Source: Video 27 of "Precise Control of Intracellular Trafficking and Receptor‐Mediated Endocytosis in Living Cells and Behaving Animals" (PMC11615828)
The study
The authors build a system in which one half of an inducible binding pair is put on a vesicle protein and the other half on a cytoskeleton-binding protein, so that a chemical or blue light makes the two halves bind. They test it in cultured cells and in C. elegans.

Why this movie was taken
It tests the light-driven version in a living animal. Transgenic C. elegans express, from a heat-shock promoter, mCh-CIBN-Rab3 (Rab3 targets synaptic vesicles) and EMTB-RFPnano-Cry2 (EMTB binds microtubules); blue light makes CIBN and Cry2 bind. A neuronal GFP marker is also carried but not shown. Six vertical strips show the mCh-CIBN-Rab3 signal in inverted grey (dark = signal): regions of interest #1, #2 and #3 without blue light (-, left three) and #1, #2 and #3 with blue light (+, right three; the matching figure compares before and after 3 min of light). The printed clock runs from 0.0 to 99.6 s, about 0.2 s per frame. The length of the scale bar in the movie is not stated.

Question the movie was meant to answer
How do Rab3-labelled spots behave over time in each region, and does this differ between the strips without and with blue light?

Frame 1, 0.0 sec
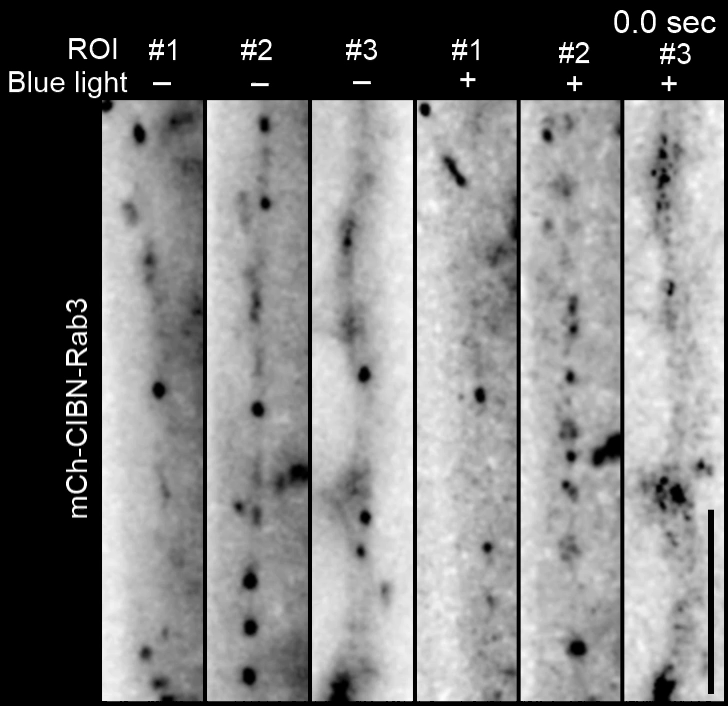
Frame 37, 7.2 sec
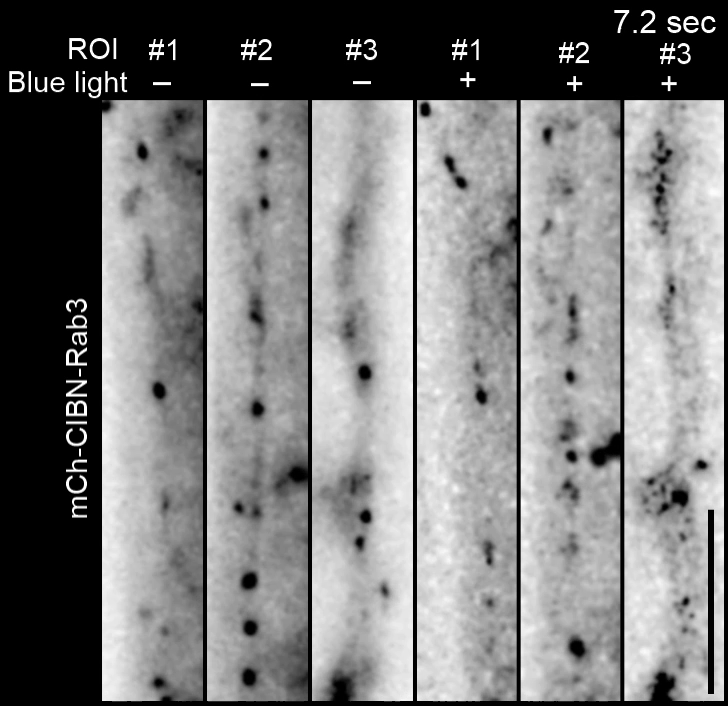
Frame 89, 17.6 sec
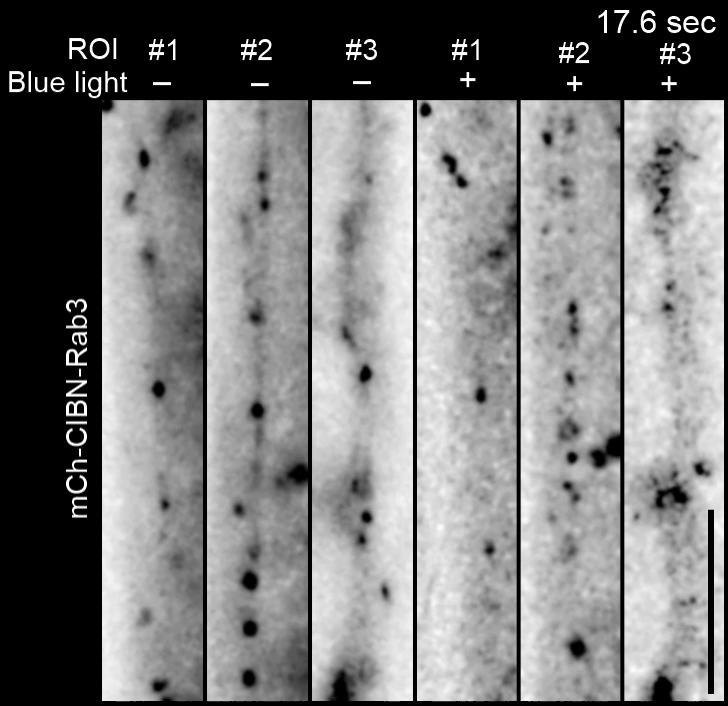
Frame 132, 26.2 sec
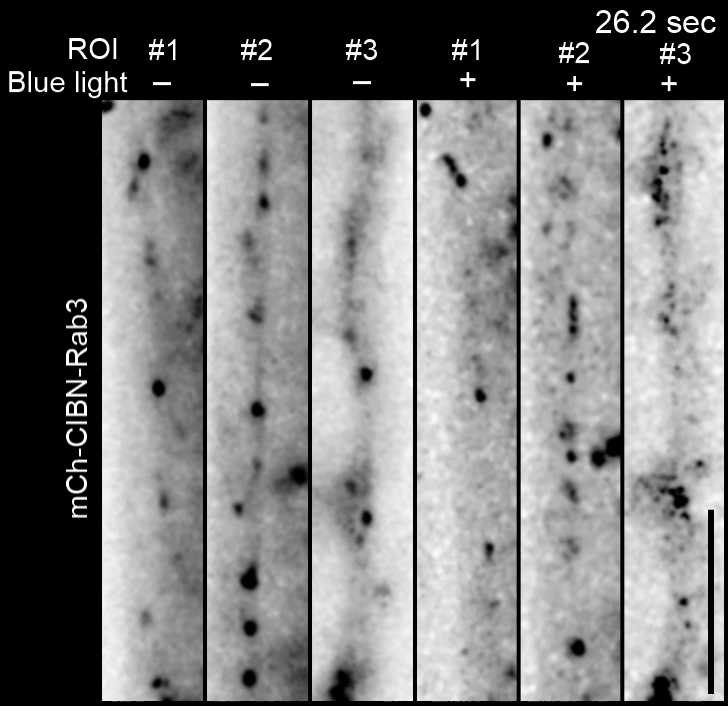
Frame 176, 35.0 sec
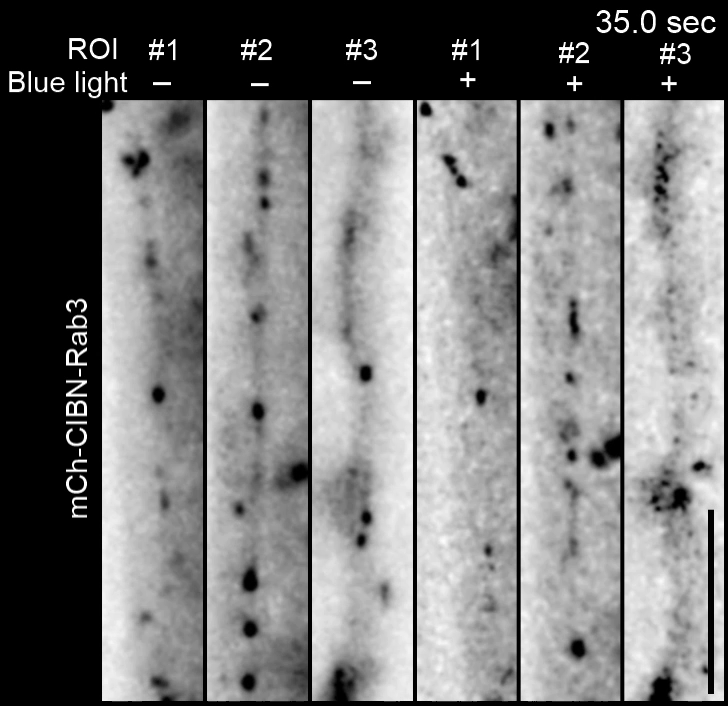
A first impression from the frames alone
The large compact Rab3 carriers present without light are missing from matching places after light. Seen: shared landmarks suggest paired fields (side blob in region #2, end mass in region #3, middle spot in region #1). Unlit region #3 holds a large isolated spot and dense spots that travel. Lit region #3 shows only grainy bands, a speckled cluster and the end mass, with no comparable compact carrier along the process. In region #2, allowing for the small offset of the side blob, one lit large spot roughly matches the end spot of the unlit row, but nothing comparable lies where the other two spots joined. Inference: the large cargo left or dispersed before the lit recording, or the focal plane changed. If so, part of the lit stillness, especially in region #3, reflects loss of the trackable mobile class rather than arrest of the same carriers. The notes compare motion but do not ask whether the same carriers are present.

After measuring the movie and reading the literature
One travelling Rab3 spot missing after light
In one of three regions of one worm recording, a large moving Rab3 spot seen before blue light is absent afterwards, but such spots also move or leave without light, and the after-light strip is a separate, noisier recording, so the cause of the absence cannot be told from this movie.

What cannot be tested comes first: no continuous recording through light onset, z-stack or unlit repeat exists, so why a carrier is missing is inference.

The first reader noticed that large Rab3 spots seen without light seem absent from matching places after light. This holds clearly in 1 of 3 regions. In unlit region 3 one large spot moves 5.3 um and another moves off near 88 s. After light the open process has nothing like them: the strongest score there is 24, while a pasted copy of the unlit spot scores 105 and is found even with moderate blur. Strong blur or about four-fold relative fading would hide it.

Parts of the description are wrong. A cluster core lies 0.44 um from where the lower spot should be, though that match could be chance (P=0.11), and a new compact spot sits beside the process. The grain is redrawn every 0.2 s (residual correlation 0.03-0.06, against 0.35 where real spots move), so it is frame noise, not small vesicles. Region 2 cannot be compared: its strips register no better than wrong pairs, and its spots match no better than chance. Region 1 pairs well, with 2 of 4 spots retained (P=0.007).

The likeliest reason is ordinary turnover between two separate recordings. Unlit carriers travel, merge and leave within 99 s, and half a strip takes about 31 s at 0.5 um/s. Against this, the missing spot had been still for over 30 s when the unlit movie ended. A different focal plane is a serious rival: the lit end mass has a sharper edge (14 v 23 px), and lit noise at equal grey is up 6.8-fold in region 3, against 3.6-3.8 elsewhere. I infer weaker signal stretched for display.

Does light remove the mobile class? Regions 1 and 2 keep compact spots under light; 14 of 16 stay within 5 px, against 7 of 17 unlit (p=0.01). That contrast fades for the largest spots (LoG>75, 12 px: 7 of 8 v 5 of 7, p=0.57), so arrest of the largest carriers specifically is not shown. One COS7 cell keeps its spot number through light, but with another vesicle protein and reversed halves.

Figure 6a already plots the missing line without comment. This is a fair caution about one region of one recording, not a new effect.

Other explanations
(a) Different focal plane in region 3, about 22%. For: the end mass is sharper in the lit strip (edge 14 v 23 px), so planes or processing differ; excess noise; middle band 19 v 26 px. Against simple blur: lit side spot is compact (FWHM 10-11 v 14-17 px for unlit large spots) and the top band is the same width (24 v 23). 
(b) Light broke up or released the large carrier, about 10%. For: absence only. Against: compact spots remain in lit regions 1 and 2; spot number in one COS7 cell stays at 204-219 through 180-350 s, though that uses VAMP2 with Cry2 on the vesicle, the reverse arrangement. 
(c) Region 3 strips are different places, about 8%. For: one wrong pairing scores higher; spot match no better than P=0.11. Against: same clear patch, band, cluster and end mass after an 18-px shift. 
(d) Grain is a cloud of small vesicles from the large carrier: not supported. It does not persist for 0.2 s and noise rises in all three lit strips; very fast diffusing vesicles cannot be formally excluded.

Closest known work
PMC11615828 (source; passages, Figures 5, 6 and S20 opened): same data; absence visible in kymographs, not discussed. What is left: only the measured caution that region 3 lacks its traveller, that its grain is frame noise and that region 2 cannot be paired. PMC9763335 (opened, passages): optoSynC clusters synaptic vesicles in C. elegans with Cry2, reporting clustering and behaviour; in the passages read, no tracked axonal carriers lost. PMC7873188 (opened, passages): RAB-3 carriers in C. elegans axons move, pause and resume without light, supporting turnover. PMC5553083 (opened, passages): deconvolution of very weak signals can erase real structures; different software, and not about grain. PMC7811173 (abstract only): light-induced heterodimerization repositions organelles in C. elegans with another pair.

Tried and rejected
No duplicated frames; mean strip intensity flat over 99 s, so bleaching within a strip is not visible (perhaps normalised). Raw high-pass correlation was dominated by fixed structure and the scale bar; replaced by residual correlation. Scale bar gave false spots in lit region 3; masked in checks. Simple defocus of the lit strip: not supported by spot and edge widths, but these show the planes or processing are not identical. The persistence contrast was swept over 12 settings: regions 1+2 p=0.010 to 0.57. Region 2 spot matching: no better than chance at either shift. Videos S25 (rapamycin, neurons) and S28 (swimming) viewed; no usable test.

